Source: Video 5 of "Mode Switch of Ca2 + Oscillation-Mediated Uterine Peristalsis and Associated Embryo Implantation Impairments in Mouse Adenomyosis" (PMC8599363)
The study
The authors cut mouse uteri across their long axis into living slices 250 µm thick, keeping the inner circular and outer longitudinal smooth muscle layers, and image them to study uterine movement and calcium. They compare CD-1 females given tamoxifen on days 1 to 5 after birth, to induce adenomyosis (endometrial tissue within the muscle), with females given vehicle only.

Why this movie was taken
It is original data from a vehicle-treated control at postnatal day 14, a short excerpt of a recording of about 1 h. No drug is described as added during this recording. Movement is measured as change in the area of the whole slice. The methods describe phase-contrast images at 1 per second, without calcium dye, at about 33 °C; the slice appears bright on a dark background here, and brightness should not be read as calcium. Single greyscale panel; the printed clock runs from 00:00 to 01:30 (min:s), 91 frames, about 1 s apart. Scale bar 200 µm.

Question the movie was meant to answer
Does the slice change size or shape over this period, and if so, when, where and in what pattern?

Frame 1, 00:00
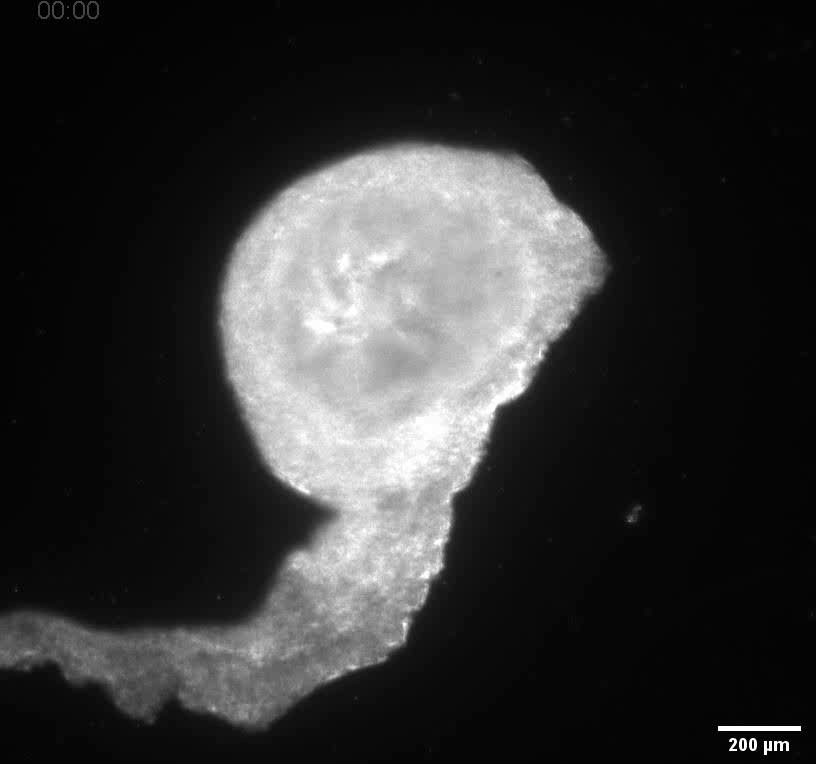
A cross-section of immature mouse uterus lies here as a living ring of muscle around its lining, roughly 0.9 mm across. The outer rim should be myometrium, with circular fibres inside longitudinal ones, though I cannot separate the two layers at this resolution. Inside it the smoother, darker zone is probably endometrial stroma, and the bright, folded streaks near the middle probably mark the collapsed lumen and its epithelium. The strap of tissue leaving one side is most likely mesometrium, which carries vessels and some smooth muscle of its own.

In uterine muscle generally, spontaneous action potentials admit calcium through L-type channels, calcium-calmodulin activates myosin light-chain kinase, and myosin pulls on actin; gap junctions spread the excitation. Circular fibres would then narrow the ring, while longitudinal fibres, cut across here, would pull mostly out of the plane. With no drug described, any rhythm would have to come from the tissue itself, and this control asks whether two-week-old muscle already produces one.

For now the ring is rounded and smooth-edged, with no local constriction apart from the neck where the strap joins. One frame cannot tell relaxed muscle from steady tone, so this outline serves as the reference.

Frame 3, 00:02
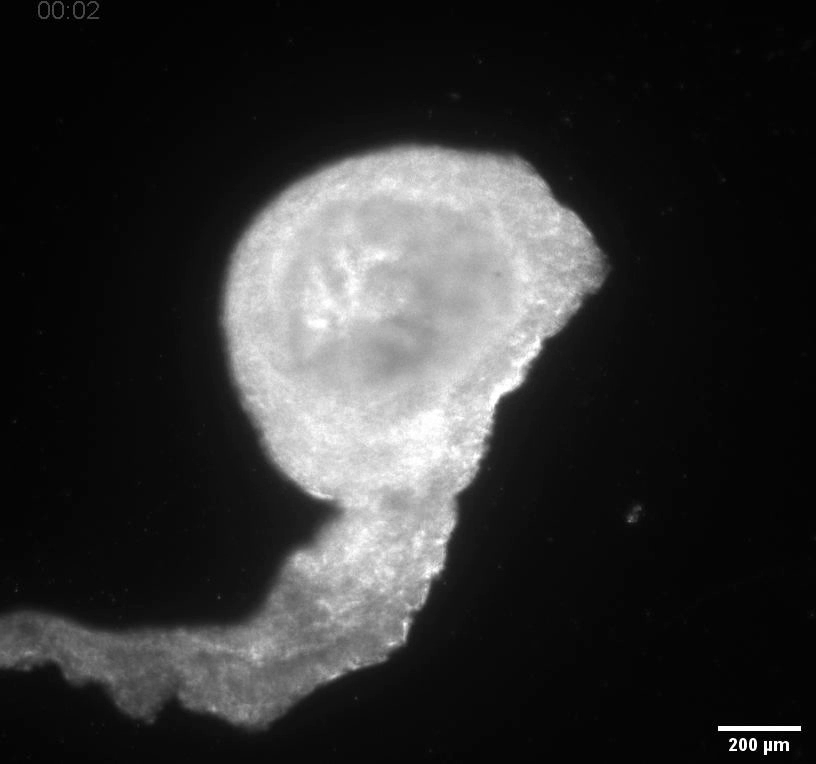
The ring begins a spontaneous contraction, and it does not start everywhere at once. At 00:01 the notched edge and the rim opposite the mesometrium already draw in by about 8 to 9 µm, while the mesometrial wall is still. By 00:02 the whole ring has joined: the stroma's mesometrial border moves roughly 30 to 45 µm toward the lumen, further at its tip, the wall there thickens, and the bright folds crowd together. The outer rim follows by about 20 µm at the notched edge, 17 µm at the shoulder beside the strap and 6 µm away from the notch, so the ring's area has fallen by about 2.5%.

Circular fibres would do this: at nearly constant volume, shortening around the ring thickens the wall inward. The lining, also hardly compressible, probably bulges toward the cut faces, which may explain its softened texture. Bulging or a focus shift could exaggerate the inner narrowing, but the rim moves as well and the far strap stays sharp and still, so stage drift or whole-slice refocusing is unlikely. The earlier start at the notch could mean excitation arriving there first, or simply a freer edge yielding first.

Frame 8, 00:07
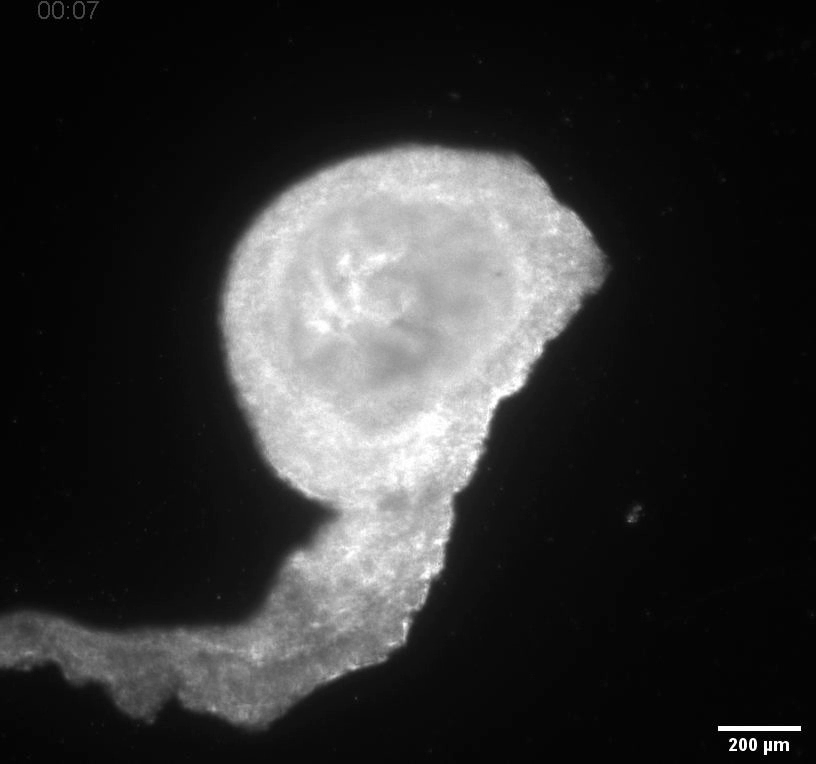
The muscle reaches peak shortening at about 00:03 and then lets go, which makes this a brief phasic contraction rather than the start of sustained tone. The release is not smooth. The ring eases by about a quarter at 00:04, tightens slightly again at 00:05, most visibly on the shoulder beside the strap and the rim away from the notch, and only then relaxes. By 00:07 the stroma's mesometrial border has moved back by roughly 20 to 50 µm and the wall there has thinned, while the shoulder has recovered about two thirds of its travel and the notched edge only a third. The luminal folds separate as the lining settles.

A small second tightening is what a second action potential would produce before force from the first has decayed; in uterine muscle generally, repeated spikes add up their calcium [PMC6002389]. No voltage is seen here, so this remains an inference. After the last spike, repolarisation closes L-type channels, pumps and exchangers clear calcium, and myosin phosphatase dephosphorylates the light chains; the compressed stroma probably recoils as the ring releases. One cycle does not yet establish a rhythm.

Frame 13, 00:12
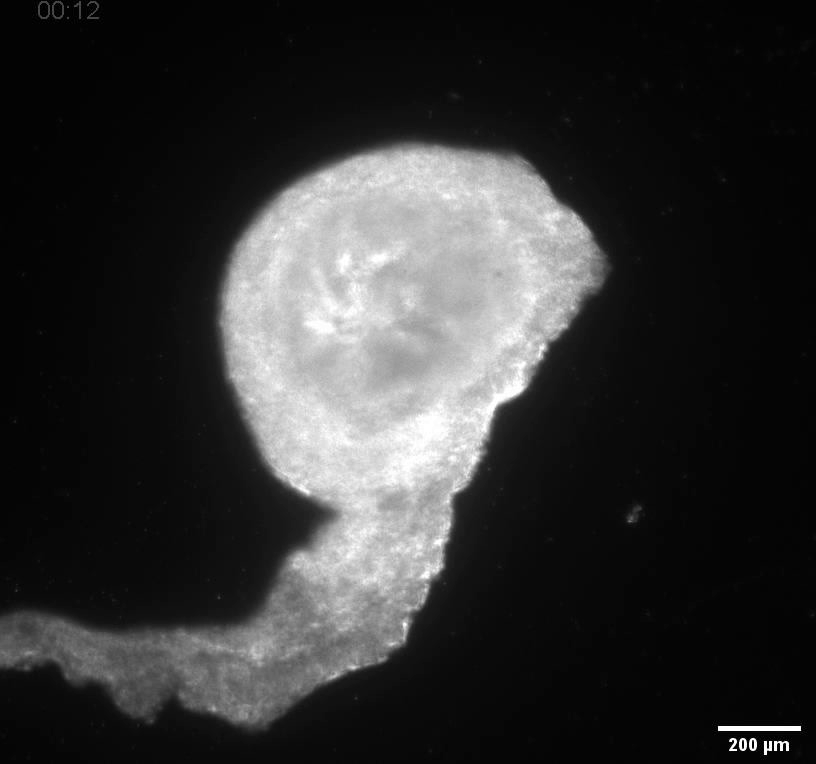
The ring is still shedding force, now mainly at the notched edge, and slows toward rest. That edge eases outward by about 11 µm and the stroma spreads slightly toward it, while the mesometrial border, nearly recovered already, moves by 10 µm at most. The luminal folds move apart a little and sharpen. Recovery slows markedly after 00:10, but the ring is still slightly smaller than at rest at 00:12.

A return that slows without stopping abruptly fits muscle losing its last active force while the compressed lining and connective tissue recoil toward a resting balance. The notched side lagging could reflect slower-relaxing muscle there or passive rebalancing of the lining. In uterine muscle generally, the membrane stays repolarised between bursts until slow depolarisation reaches threshold again; this approach to stillness is compatible with such a pause but cannot show membrane potential. No second cycle has begun, so the interval between contractions remains unknown.

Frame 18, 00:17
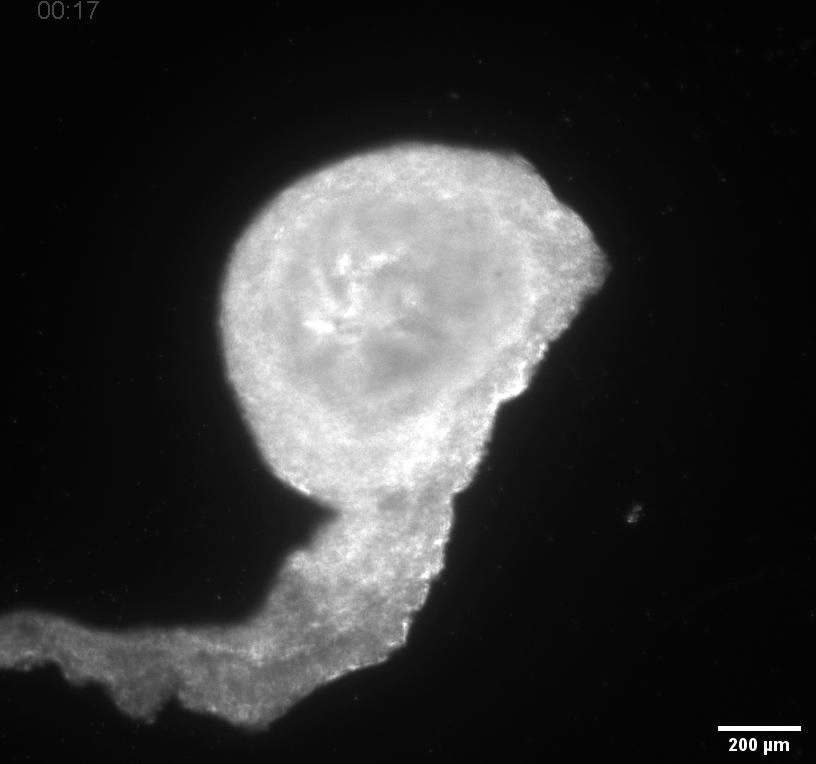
The uterine ring completes its slow recovery, rests, and at the very end shows the first sign of another contraction. From 00:12 to 00:16 the stromal border and folds are nearly still and the notched edge creeps out by its last 3 µm. At 00:17 that same edge pulls back in by about 5 µm, while the shoulder, the opposite rim and the mesometrial border move by 1 to 4 µm at most.

The first contraction also began at this edge, so the small pull is probably the start of the next one rather than a random shift. The few seconds of stillness before it fit a subthreshold pause, in which too few cells fire together to shorten the ring. They could equally hide weak, unsynchronised activity, or longitudinal fibres pulling out of the plane. Constant low tone is also possible, because a steady shape shows balanced forces rather than zero force.

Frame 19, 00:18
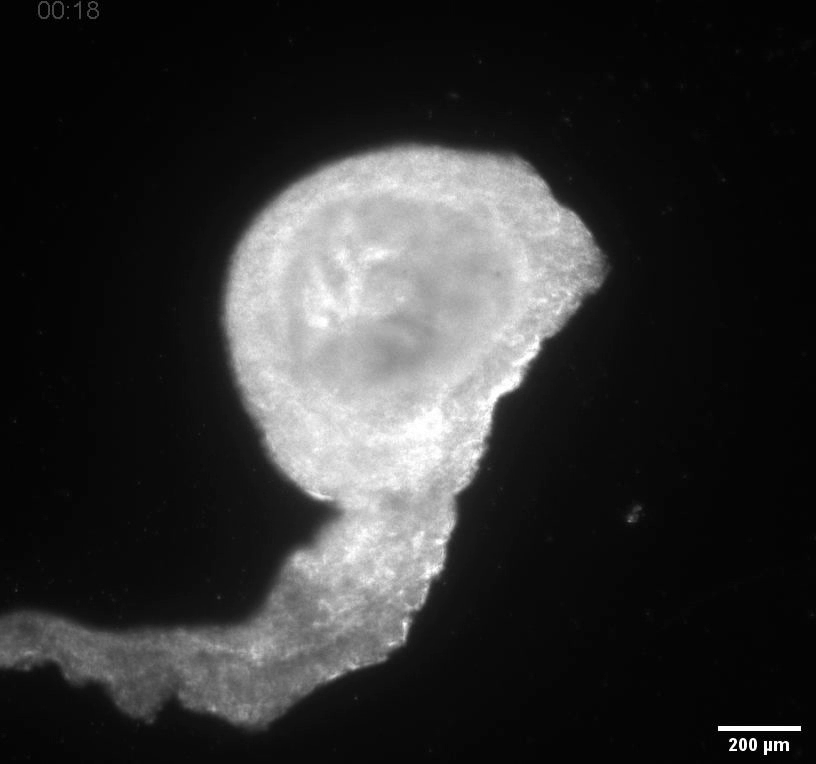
The ring fires its second contraction, and the small pull at the notched edge a second earlier now becomes a squeeze of the whole ring. Within this second the stroma's mesometrial border moves roughly 30 to 55 µm toward the lumen and the wall there thickens, while the luminal folds crowd together and blur, probably as the lining bulges toward the cut faces. The outer rim comes in too: about 17 µm further at the notched edge, 16 µm at the shoulder beside the strap and 8 µm away from the notch. The ring's area drops by nearly 3%, and the far strap stays still.

Recruitment of the whole ring within about a second suggests closely coupled circular fibres, probably through gap junctions. The notched edge again moves ahead of the mesometrial wall, which could reflect where excitation arrives first or which edge yields first; one-second sampling cannot decide. The two contractions are about 16 s apart, which supports recurring activity, though one interval cannot establish regularity.

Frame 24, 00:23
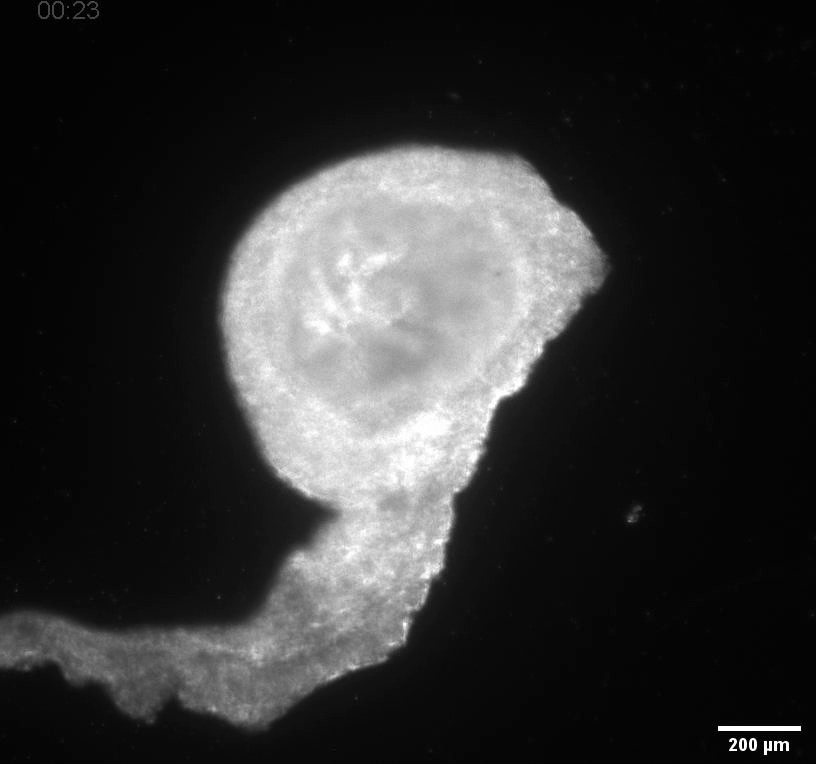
The muscle holds its peak to 00:19, then lets go in two steps, so the second squeeze was also brief and phasic. The ring eases at 00:20, tightens slightly again at 00:21, mainly at the shoulder beside the strap and the rim away from the notch, and then relaxes steadily. By 00:23 the stroma's mesometrial border has moved back by roughly 20 to 50 µm as the wall there thins, the shoulder has eased out by about 12 µm and the notched edge by only about 8 µm. The luminal folds separate and sharpen as the lining settles, and the far strap stays still.

The small re-tightening falls about three to four seconds after onset, as in the first cycle, so it is unlikely to be a chance focus change. It probably reflects a second action potential in the same burst, adding a partly fused twitch to the first. The fast onset and slower return also repeat, which suggests that much the same muscle is recruited each time. The greater travel of the inner border near the mesometrium could reflect stronger muscle there, softer stroma or the lumen's off-centre position; the outline cannot separate these.

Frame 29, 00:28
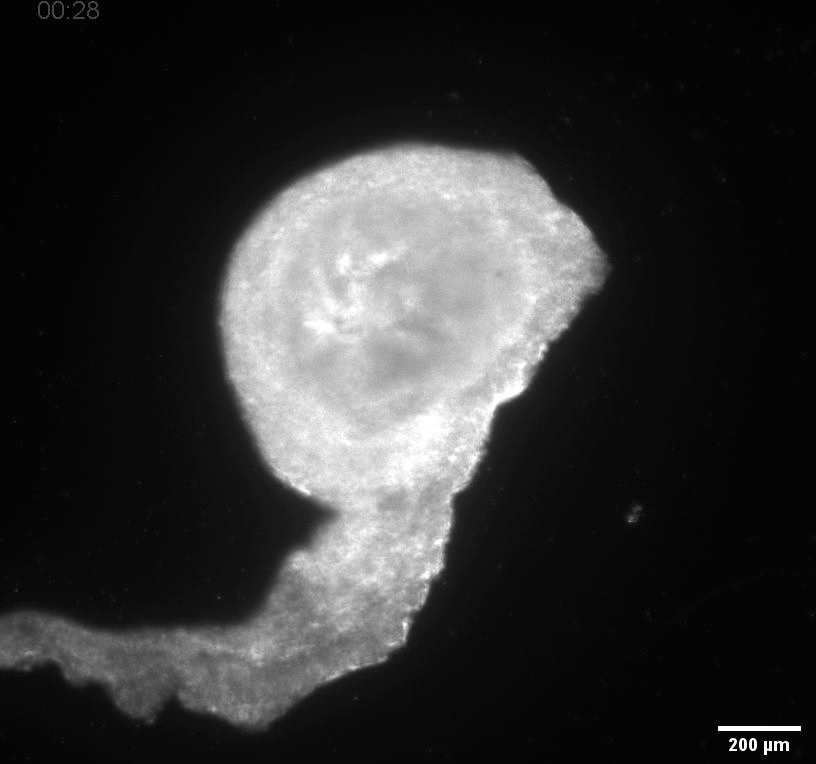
The ring is finishing its second relaxation and approaching rest. The notched edge does most of the remaining work, easing outward by about 11 µm while the wall on the mesometrial side, which led the recovery, moves only slightly. Recovery slows after about 00:26, and at 00:28 the ring still lacks about a tenth of what it lost.

This closely matches the end of the first cycle, including the late return of the notched side. From onset, the ring regains half its lost area in six to seven seconds and nine tenths in eleven to twelve, as expected if a similar activation burst reaches much the same muscle and is followed by the same force decay and elastic recoil. The notch side settling last could mean slower-relaxing muscle there, or simply passive rebalancing of the lining. The return to nearly the same shape argues against tone building up between contractions, and the next onset will test the roughly 16 s interval.

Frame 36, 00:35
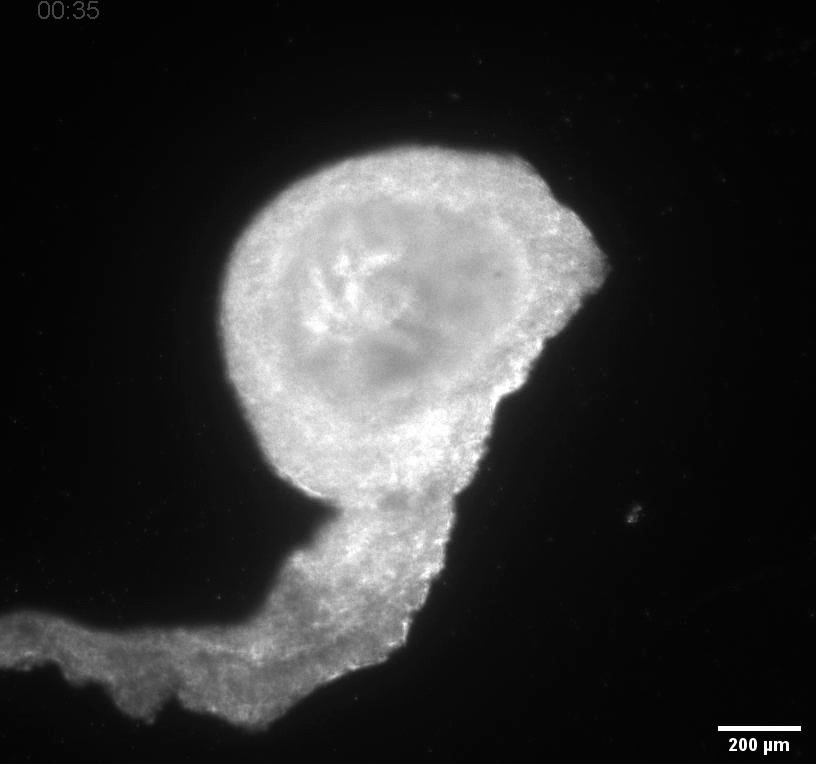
The muscle begins a third contraction in the last second of this interval, and the mesometrial side is clearly late to join. Through 00:34 the ring is nearly still, apart from a shift of about 3 µm on the rim opposite the mesometrium. At 00:35 the notched edge pulls in by about 16 µm and the opposite rim by about 7 µm, while the shoulder beside the strap moves about 7 µm, the rim away from the notch does not move and the stroma's mesometrial border retreats by only about 5 to 10 µm, slightly more at its tip. The luminal folds shift by about 12 µm away from the notched edge, as if that wall is pushing the lining across. Ring area has fallen by 1.5%.

The notched and opposite walls therefore shorten first, so excitation may enter the ring there and travel round to the mesometrial side, although a freer edge yielding first would look similar. The contractions are now about 16 and 17.5 s apart. With no drug described, this strengthens the case for an intrinsic rhythm at P14, near 3.5 contractions per minute. No gradual narrowing of the whole ring precedes the squeeze, which suits a threshold event.

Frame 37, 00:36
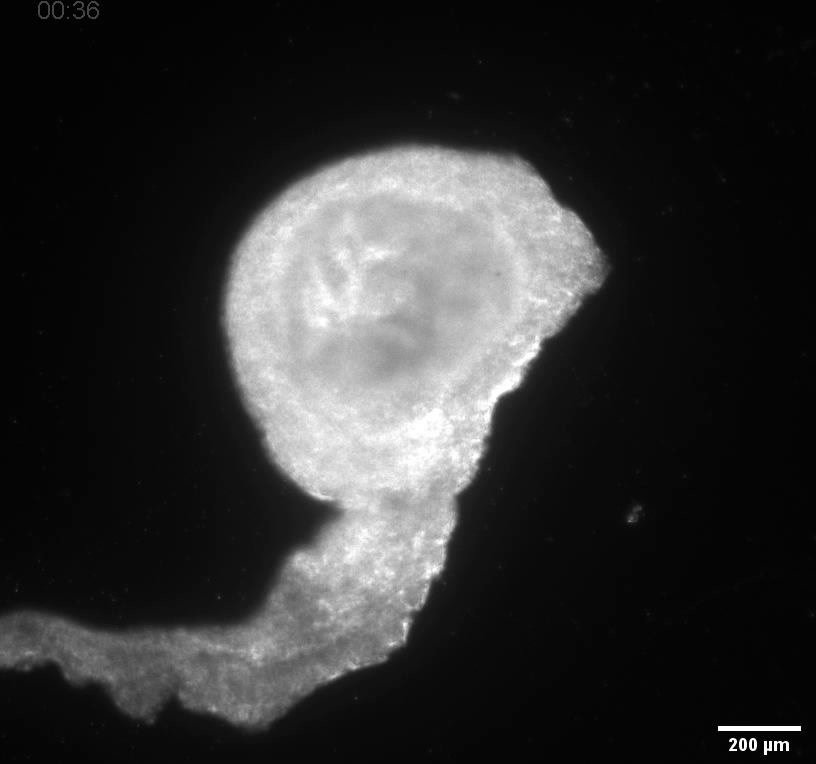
The third contraction now reaches the rest of the ring, so the squeeze takes about two seconds to become complete. The stroma's mesometrial border, almost still a second earlier, moves roughly 25 to 45 µm toward the lumen and the wall there thickens. The shoulder beside the strap draws in by a further 12 µm or so and the rim away from the notch by about 9 µm, whereas the notched edge adds only about 6 µm to the movement it made first. The luminal folds soften and are pushed away from the mesometrium. Ring area reaches its minimum, about 3% below rest, and the far strap stays still.

Shortening has thus passed from the notched and opposite walls to the mesometrial side and the far flank within about a second. That would fit excitation spreading through coupled circular fibres, at very roughly a millimetre per second or faster over this distance. It could also reflect force building at different speeds in muscle activated almost together, since calcium and cross-bridges need time to act. The mesometrial wall thickens while the notched wall mostly moves inward as a unit, so the ring is closing unevenly.

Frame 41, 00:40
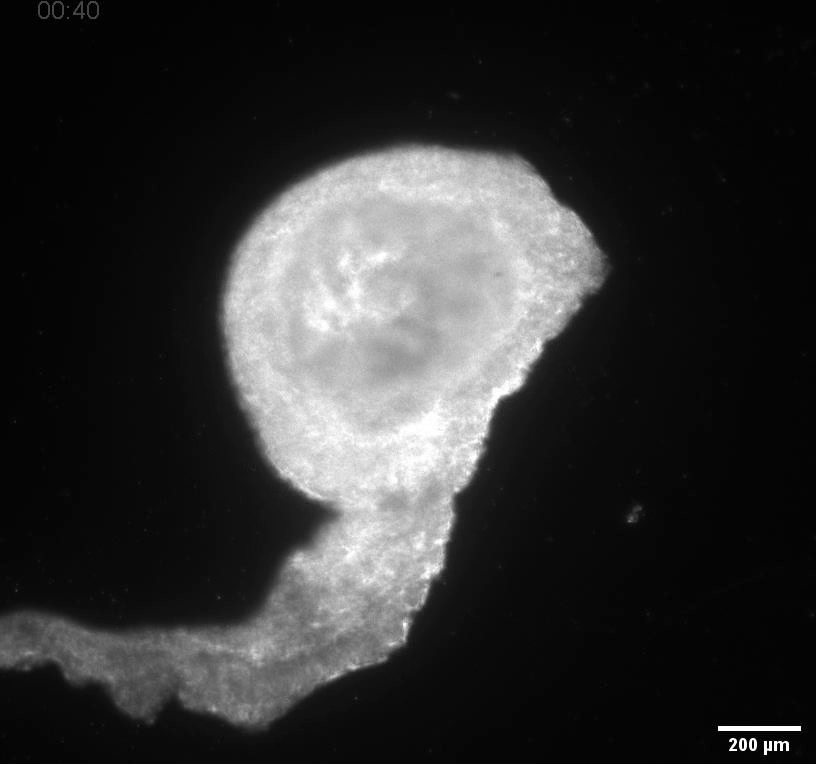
The muscle is releasing its third squeeze, and the recovery again takes seconds where the onset took one or two. After 00:36 the ring makes no further overall inward movement. It eases until 00:38, pauses at 00:39, when the rim away from the notch draws in again by about 2 µm, and then opens further. By 00:40 the stroma's mesometrial border has moved back by roughly 15 to 45 µm as the wall thins. The shoulder has recovered about half of its travel and the notched edge about a third, while the far strap stays still.

The pause falls about four seconds after onset, where the earlier contractions tightened a second time. A later or weaker action potential in the same burst, its twitch almost fused with the first, would produce such a shoulder on the recovery. Calcium removal and myosin dephosphorylation, aided by recoil of the lining, probably then set the slower return. The notched side is again behind the mesometrial side.

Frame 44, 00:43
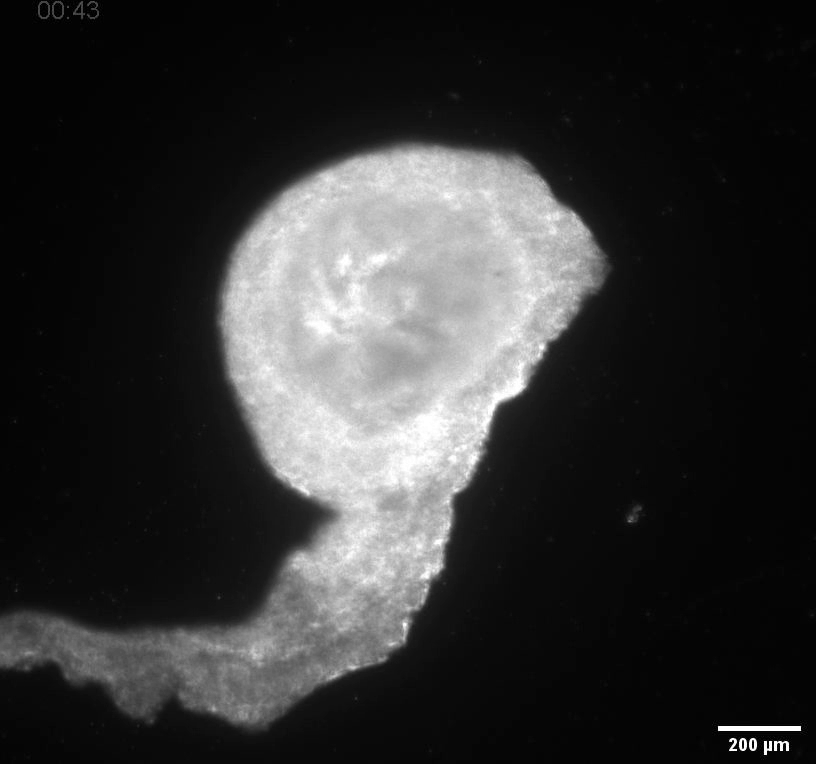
The muscle is giving up most of its remaining force, and the ring is returning toward its resting shape. The shoulder beside the strap eases out by about 7 µm, mostly by 00:42, and is then almost home. The notched edge moves out by about 9 µm and is still about 6 µm short at 00:43, with the wall there thinning as the stroma spreads toward it. The luminal folds part slightly and sharpen.

The mesometrial side has led recovery and the notched side has lagged in all three cycles. That repeated order makes a chance focus shift less likely, but it could still reflect slower-relaxing muscle at the notch or delayed elastic redistribution of the lining in a lopsided ring. Eight seconds after onset the ring has regained about three quarters of its lost area, so relaxation is well advanced but not complete. At the present interval, the next contraction would be due near 00:51 to 00:53.

